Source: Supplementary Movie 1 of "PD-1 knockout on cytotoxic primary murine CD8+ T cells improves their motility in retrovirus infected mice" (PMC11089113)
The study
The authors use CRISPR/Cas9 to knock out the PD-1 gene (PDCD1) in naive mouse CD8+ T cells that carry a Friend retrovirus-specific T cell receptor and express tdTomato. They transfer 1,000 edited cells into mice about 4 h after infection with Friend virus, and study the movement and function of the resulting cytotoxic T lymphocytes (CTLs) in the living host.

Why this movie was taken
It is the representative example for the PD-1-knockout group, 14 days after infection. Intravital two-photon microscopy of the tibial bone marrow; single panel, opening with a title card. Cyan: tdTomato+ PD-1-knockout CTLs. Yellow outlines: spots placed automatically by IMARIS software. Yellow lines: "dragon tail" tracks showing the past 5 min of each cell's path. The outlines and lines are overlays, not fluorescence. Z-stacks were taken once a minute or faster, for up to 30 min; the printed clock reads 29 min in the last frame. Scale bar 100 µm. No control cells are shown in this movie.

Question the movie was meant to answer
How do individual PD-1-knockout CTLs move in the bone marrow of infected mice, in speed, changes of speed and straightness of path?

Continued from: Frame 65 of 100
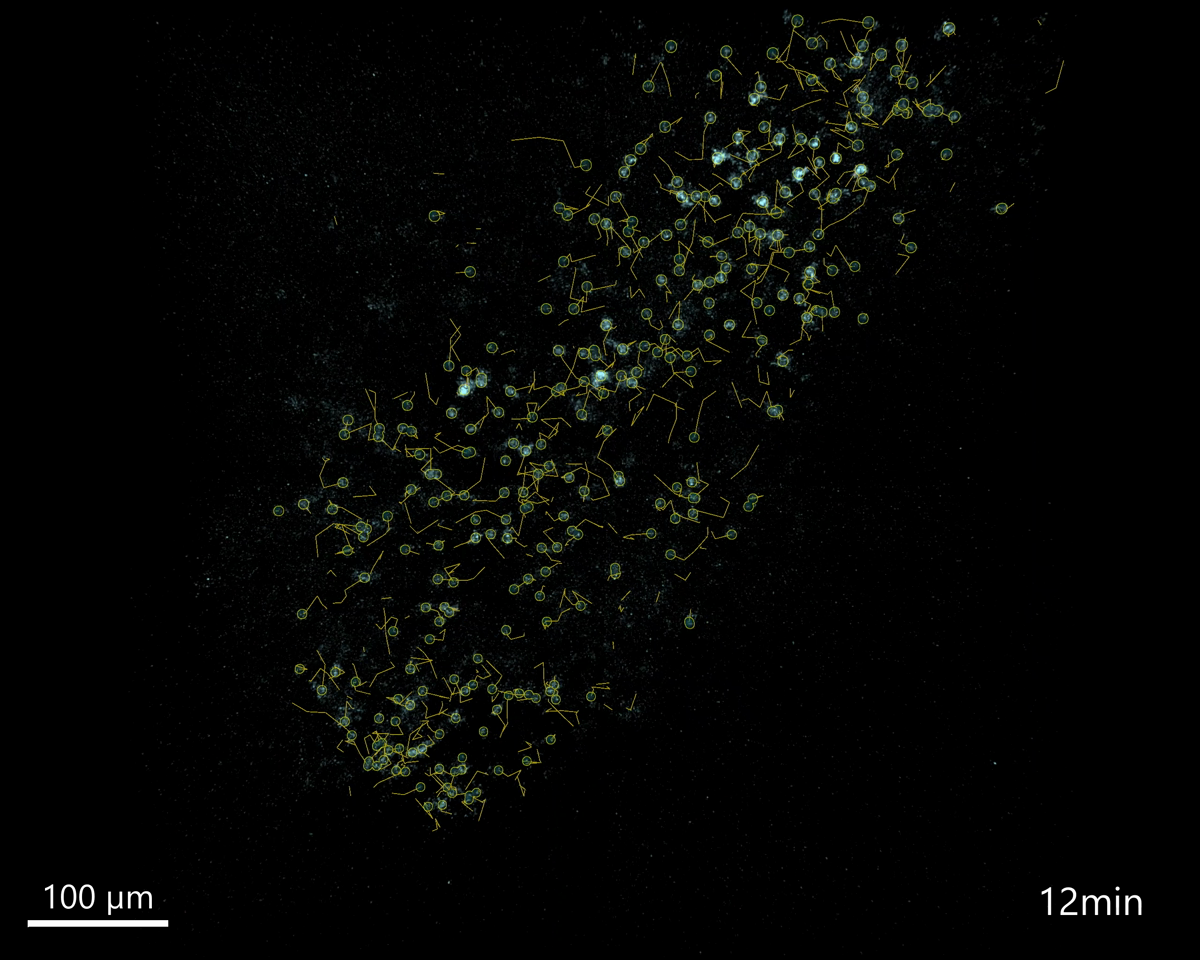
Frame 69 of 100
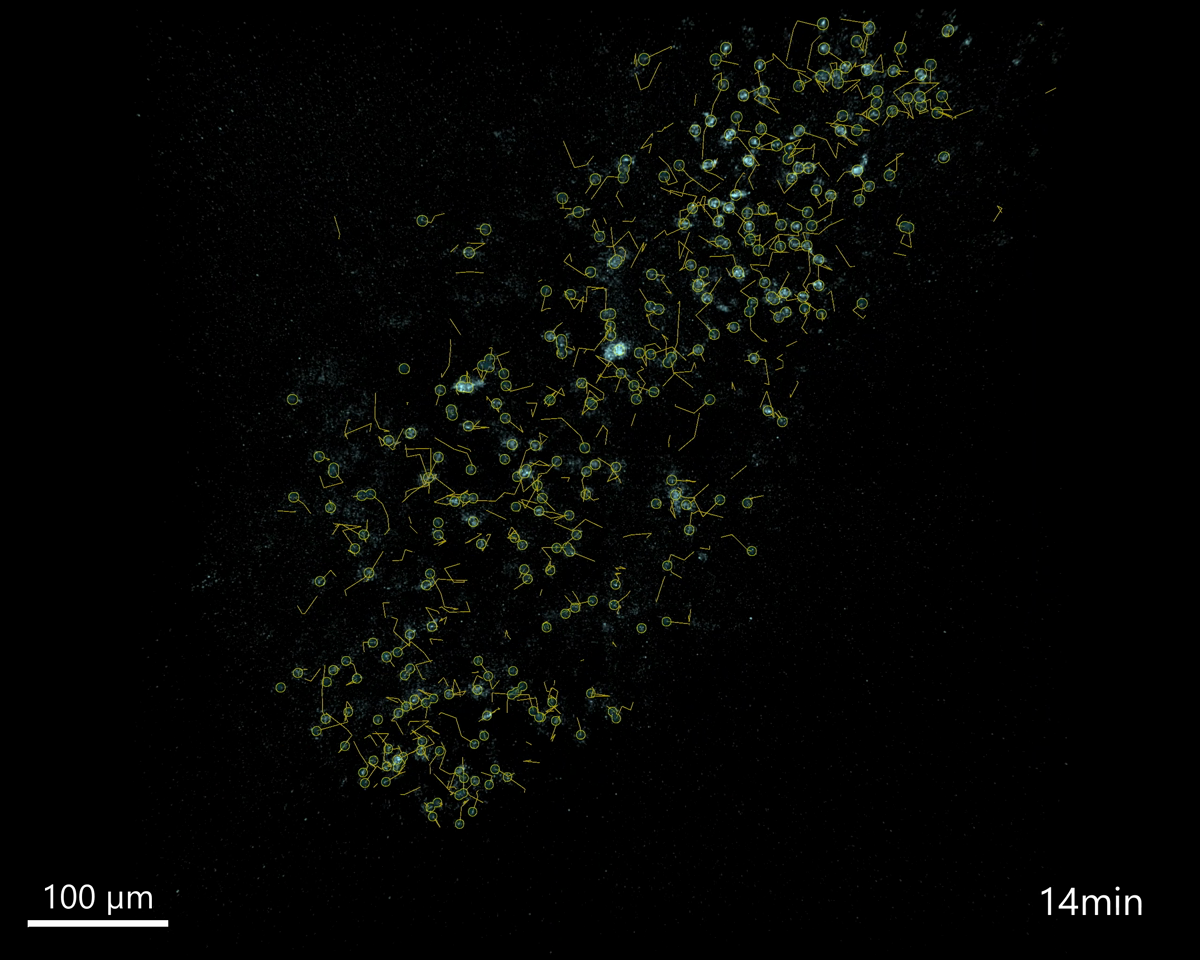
The PD-1-knockout CTLs keep combining local search with confinement, now with a clear shape change in a confined cell. The bright cell or tight pair at the band's left flank stretches to roughly 25-30 µm by 13 min and partly shortens by 14 min, while its centre stays within about 5 µm. This suggests protrusion around an anchored body, so it is probably alive and adherent rather than inert debris; a passing neighbour could also lengthen it. One bright cell in the upper group stays within about 5 µm, still consistent with antigen engagement or adhesion.

At the waist, the compact cell that has held since 10 min keeps its place. By 13 min a second bright body lies close beside it, and by 14 min the two form one larger, brighter patch. The patch that was 20 µm away at 12 min has meanwhile faded there, so a neighbour probably moved up against the held cell or came to overlap it in depth. Several other bright upper cells disappear or dim by 14 min, probably by leaving the imaged depth. The fast flank cell loses its spot after 12 min, so whether its slowing became arrest is unknown.

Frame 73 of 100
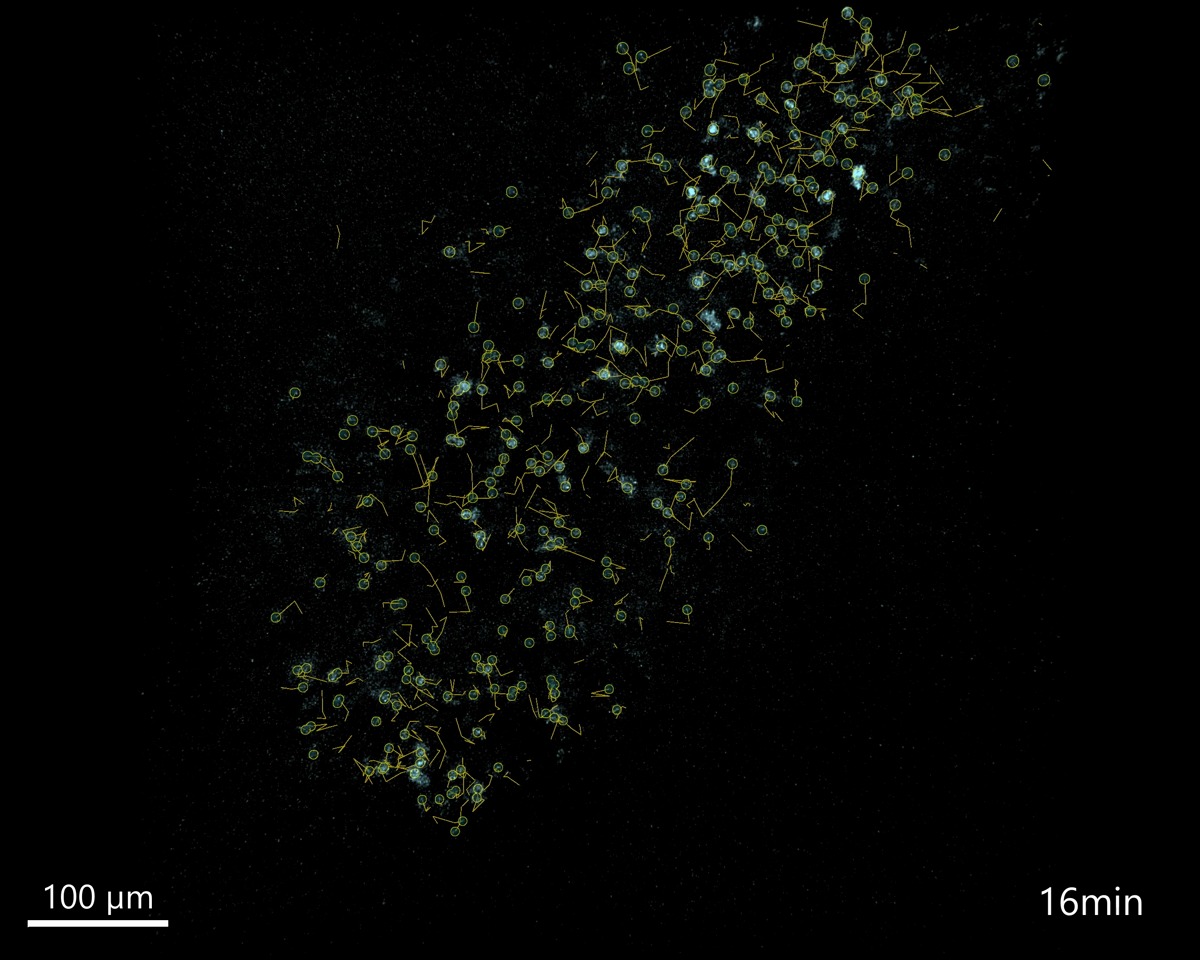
The PD-1-knockout CTLs still divide their time between running and holding, and the two behaviours occur in neighbouring parts of the marrow. At the sparse flank below the waist, one cell runs fairly straight toward the upper end, covering about 28 µm from 14 to 16 min, near 14 µm/min, so local search includes short persistent runs.

At the waist, the larger patch seen at 14 min resolves again: at 15 min two bodies about 10 µm apart lie there, and by 16 min one compact, cell-sized body remains within about 6 µm of where a cell has been since 10 min. The simplest reading is one CTL held there by adhesion or antigen engagement while a neighbour pressed close and left, though successive cells at one site are not excluded. The left-flank cell also holds within about 3 µm while its outline shortens and dims.

In the upper group, one tdTomato+ patch flares at 15 min and fades a minute later. A bright cell at the group's outer edge enlarges at 16 min while staying within about 5 µm. Depth shifts or passing neighbours could explain both, and neither shows killing.

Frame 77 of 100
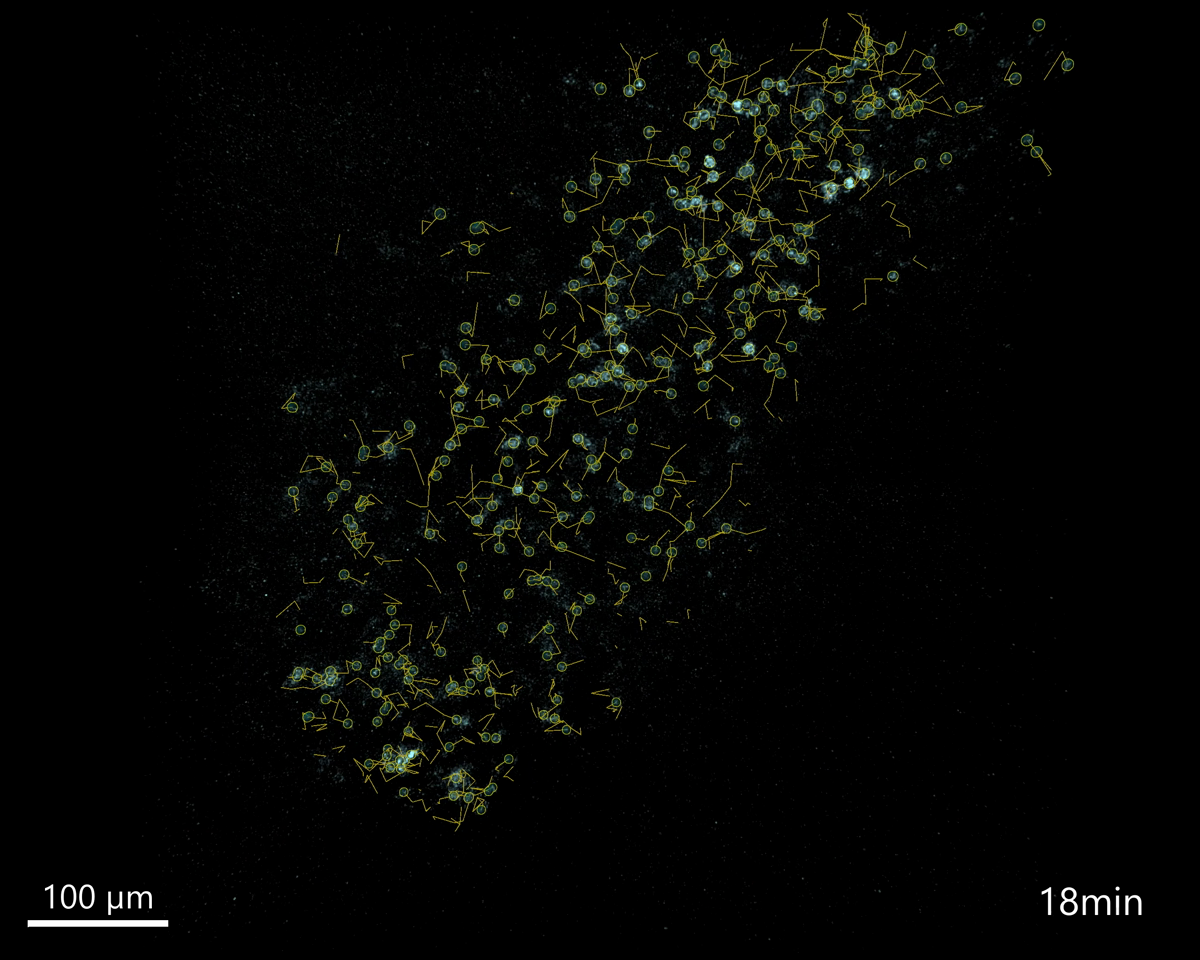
The PD-1-knockout CTLs keep searching in stop-and-go fashion, and the enlarged body at the upper group's outer edge now looks like several cells in contact. By 17 min it resolves into two compact tdTomato+ bodies about 13 µm apart, and by 18 min three lie in a row about 30 µm long. A neighbour was already present, so closely packed CTLs coming apart or shifting explain this better than division. They might share a target or an adhesive niche, but no target is labelled.

Just below that group, an isolated cell makes a near right-angle turn at 16 min and covers about 12 µm in the next minute, again suggesting local reorientation.

Two bright cells, one in the upper group and one midway along the band, hold within about 5 µm through 18 min, consistent with adhesion or antigen engagement. The left-flank signal no longer stands out, although a spot remains near its site, so whether that cell left, dimmed or changed depth is unclear.

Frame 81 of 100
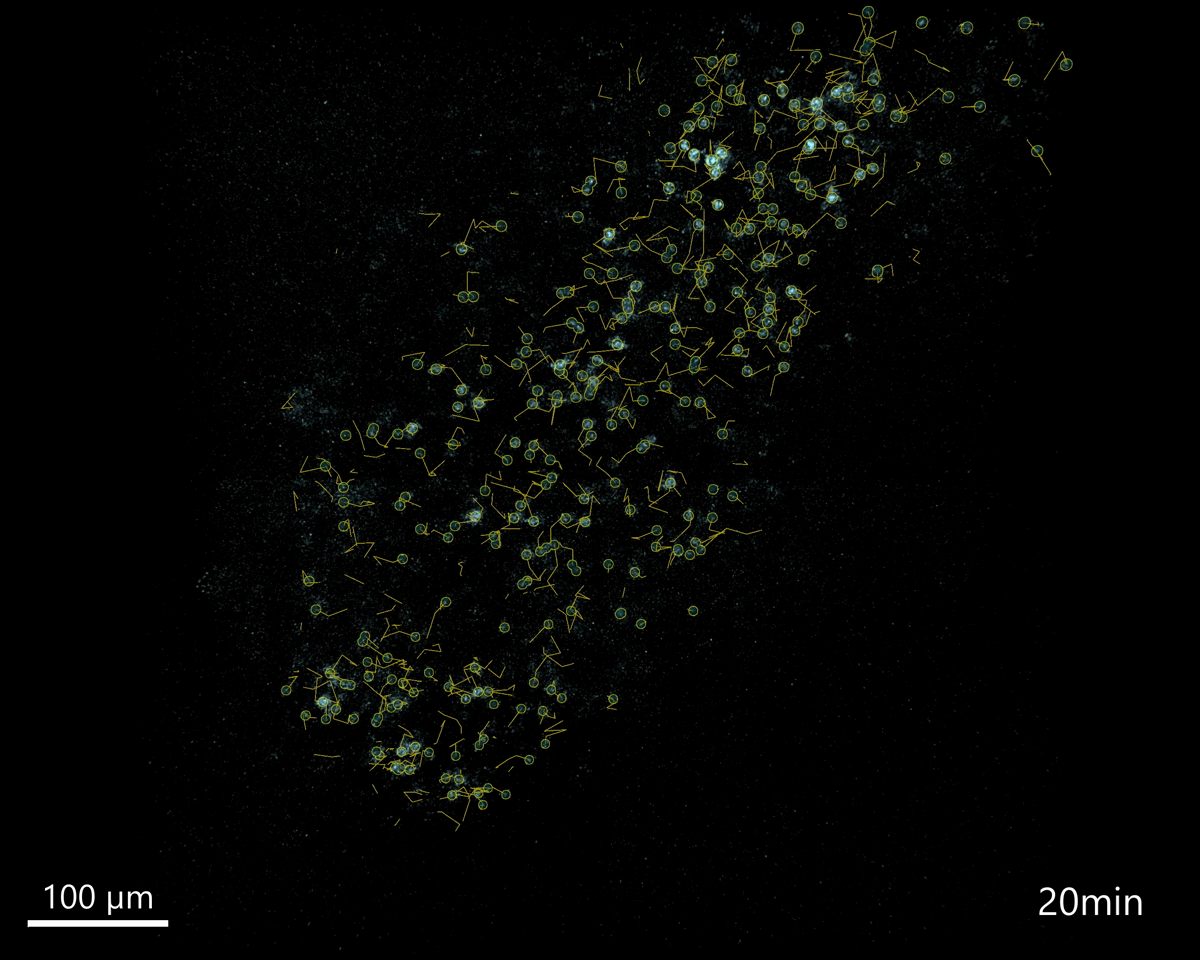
The PD-1-knockout CTLs still pair local search with holding, and crowding now forms in one part of the upper group as it loosens in another. Around a bright cell present at 18 min, a lobed tdTomato+ body about 20 µm across appears at 19 min. By 20 min several compact bodies spread over about 28 µm, so this was probably a brief cluster of CTLs, though depth overlap remains possible. A minute is too short for proliferation, and a shared target is only a guess.

The three-cell row at the group's outer edge loses its middle member by 19 min. The inner one stays bright near its original place, and a dimmer one remains at the outer end. The middle cell probably moved off or changed depth, so any contact among the three was short-lived.

The bright cell midway along the band stays within about 8 µm, still consistent with adhesion or antigen engagement. By contrast, a cell on the sparse flank runs inward about 12 µm from 18 to 19 min. No killing is identifiable.

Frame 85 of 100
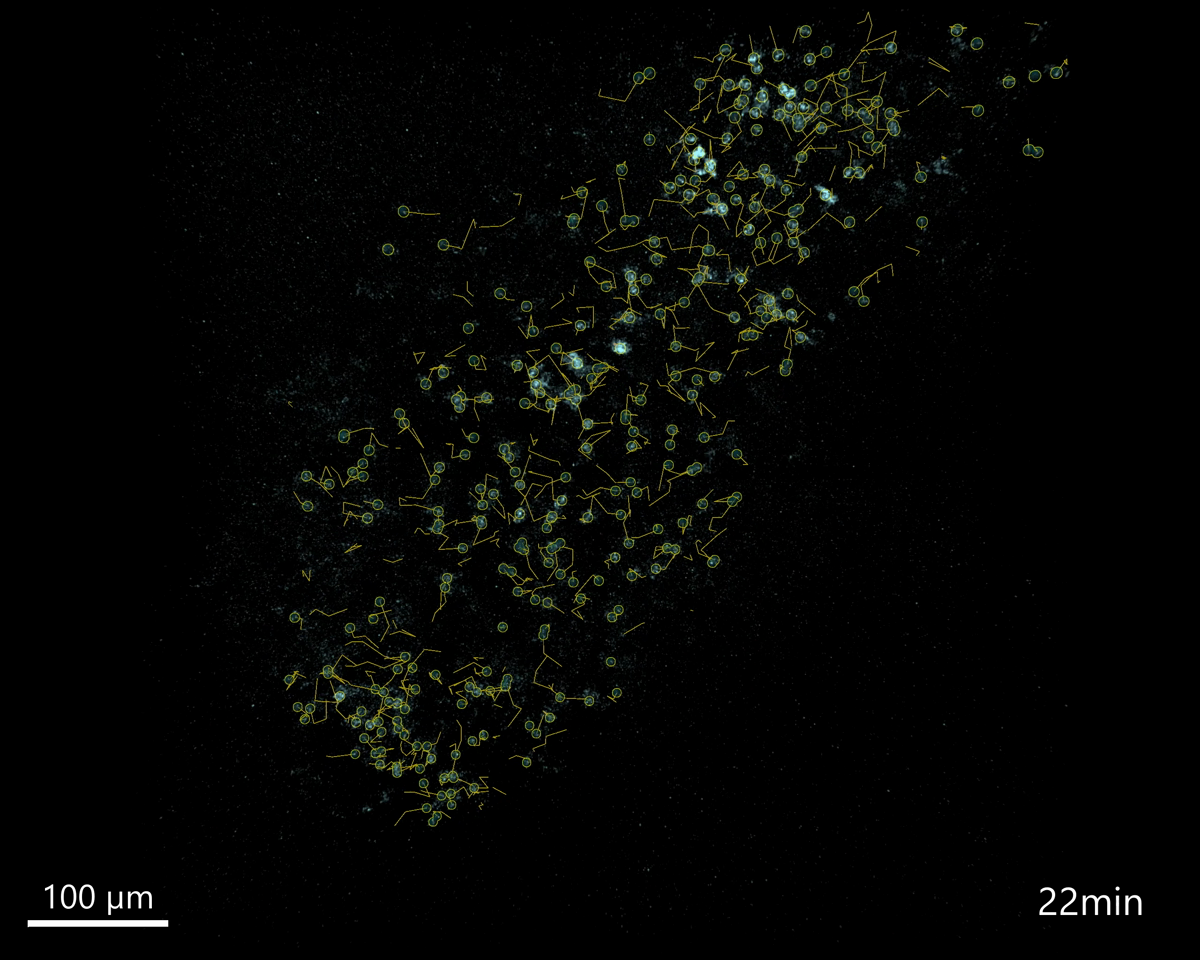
The PD-1-knockout CTLs keep alternating search with holding, and a crowded site in the upper group persists while its arrangement changes. The compact bodies there at 20 min give way to an intensely tdTomato+, elongated body by 21 min, then to two bodies about 13 µm apart by 22 min, all within roughly 20 µm. CTLs pressing together and shifting explain this better than division, though overlap in depth remains possible. The brightest bodies carry no spot, so tracking still misses some slow, clustered cells.

Just below, one cell holds within about 5 µm, at a place where a compact cell has been in every minute since the start. The bright cell at the group's outer edge shifts only about 6 µm but lengthens to roughly 15 µm, suggesting protrusion from an anchored body. Another, midway along the band, also holds within about 5 µm as its signal strengthens. Antigen engagement or adhesion could hold them.

On the open upper flank, an isolated cell that reached its place by a run of about 23 µm holds within about 3 µm from 20 to 21 min, then turns sharply and covers about 10 µm by 22 min, a pause and restart in one cell. No killing is identifiable.

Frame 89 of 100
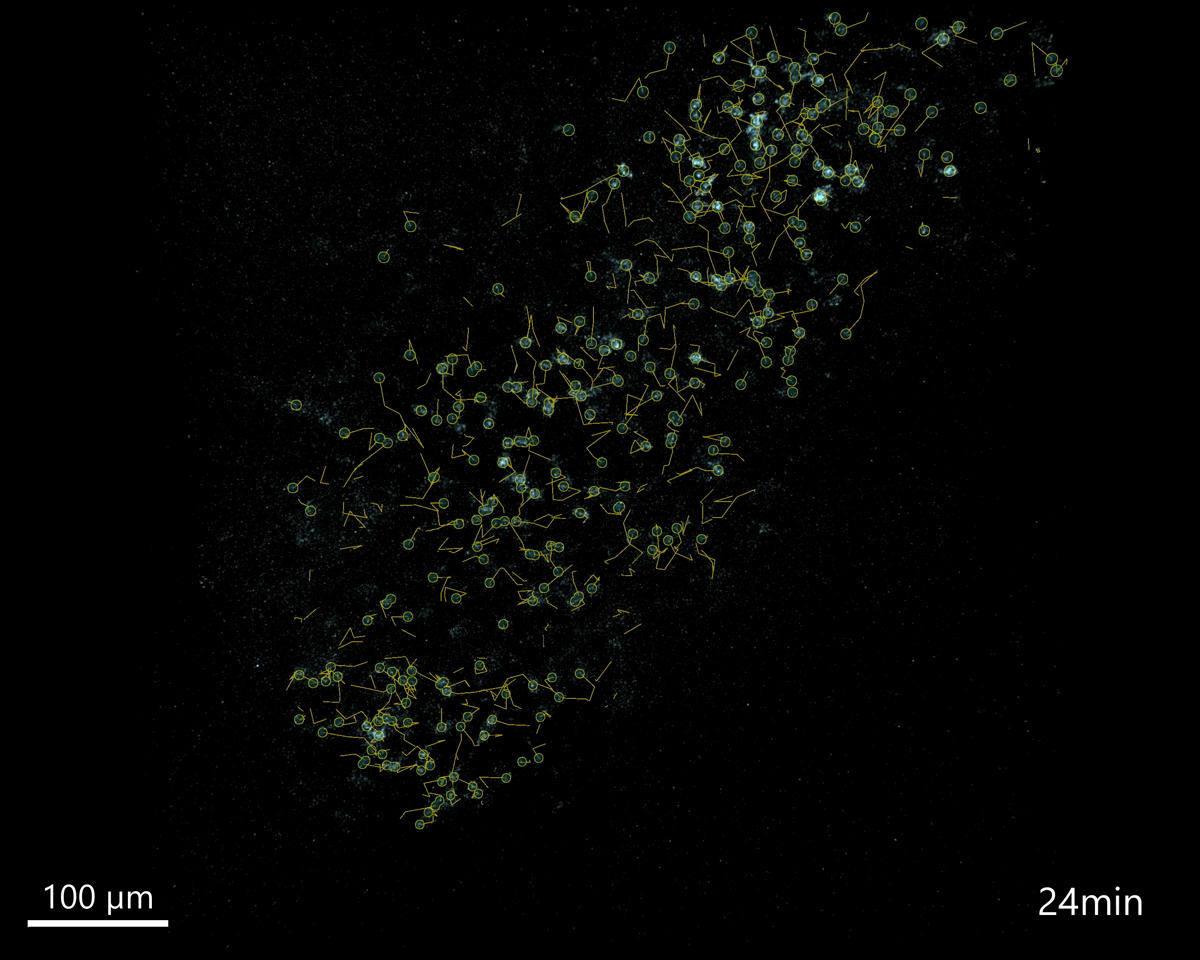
The PD-1-knockout CTLs keep mixing persistent runs with long holds, and one held cell now rounds up. The bright cell at the upper group's outer edge, stretched at 22 and 23 min, becomes compact by 24 min while shifting only about 5 µm. Drawing in a protrusion around an anchored body fits continued adhesion or antigen engagement, and a signal has stayed near this site since about 16 min. The bright cell midway along the band also holds within about 5 µm, although it dims at 23 min and then partly recovers.

The crowded site in the upper group loosens: its two intense bodies give way to dimmer, separate ones by 24 min. About 50 µm away, a compact signal lengthens into a column of roughly 25 µm, probably neighbours gathering or overlapping in depth.

On the band's opposite flank, by contrast, a cell follows a smooth, gently curving path for about 32 µm in 2 min, speeding up from about 8 to 24 µm/min, so not every path zigzags. No killing is identifiable.

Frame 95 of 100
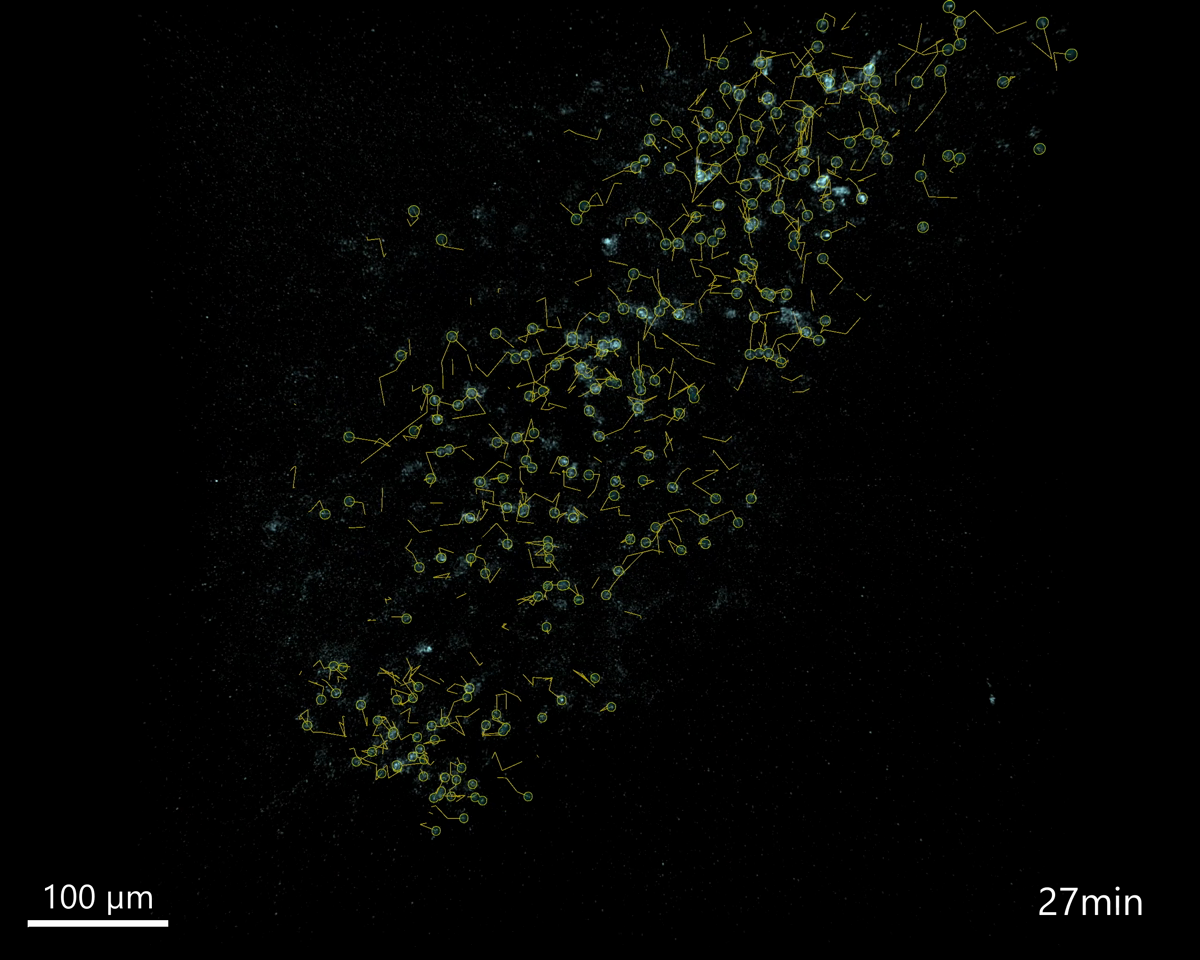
The PD-1-knockout CTLs keep roaming and holding side by side, and the rounded cell at the upper group's outer edge becomes part of a crowded site again. By 25 min a lobed tdTomato+ body about 25 µm across occupies its place, and by 26 min two bright bodies lie about 29 µm apart. A minute later two lie about 15 µm apart, though they need not be the same pair. Neighbours were already close, so CTLs gathering and shifting explain this better than division. They may share a target or adhesive niche, though depth overlap remains possible.

The bright cell midway along the band holds within about 3 µm through 27 min, again fitting adhesion or antigen engagement. Outside the upper group, an isolated untracked body appears at 26 min and barely moves by 27 min.

By contrast, the curving flank cell carries on almost straight into the band, covering about 18 µm in each of the next two minutes. Since 22 min it has gone nearly 70 µm, a strikingly persistent run among so many crooked paths. In the upper group, several tracks shuttle in parallel over about 25-30 µm, which looks more like mislinking between two adjacent crowds than travel. No killing is identifiable.

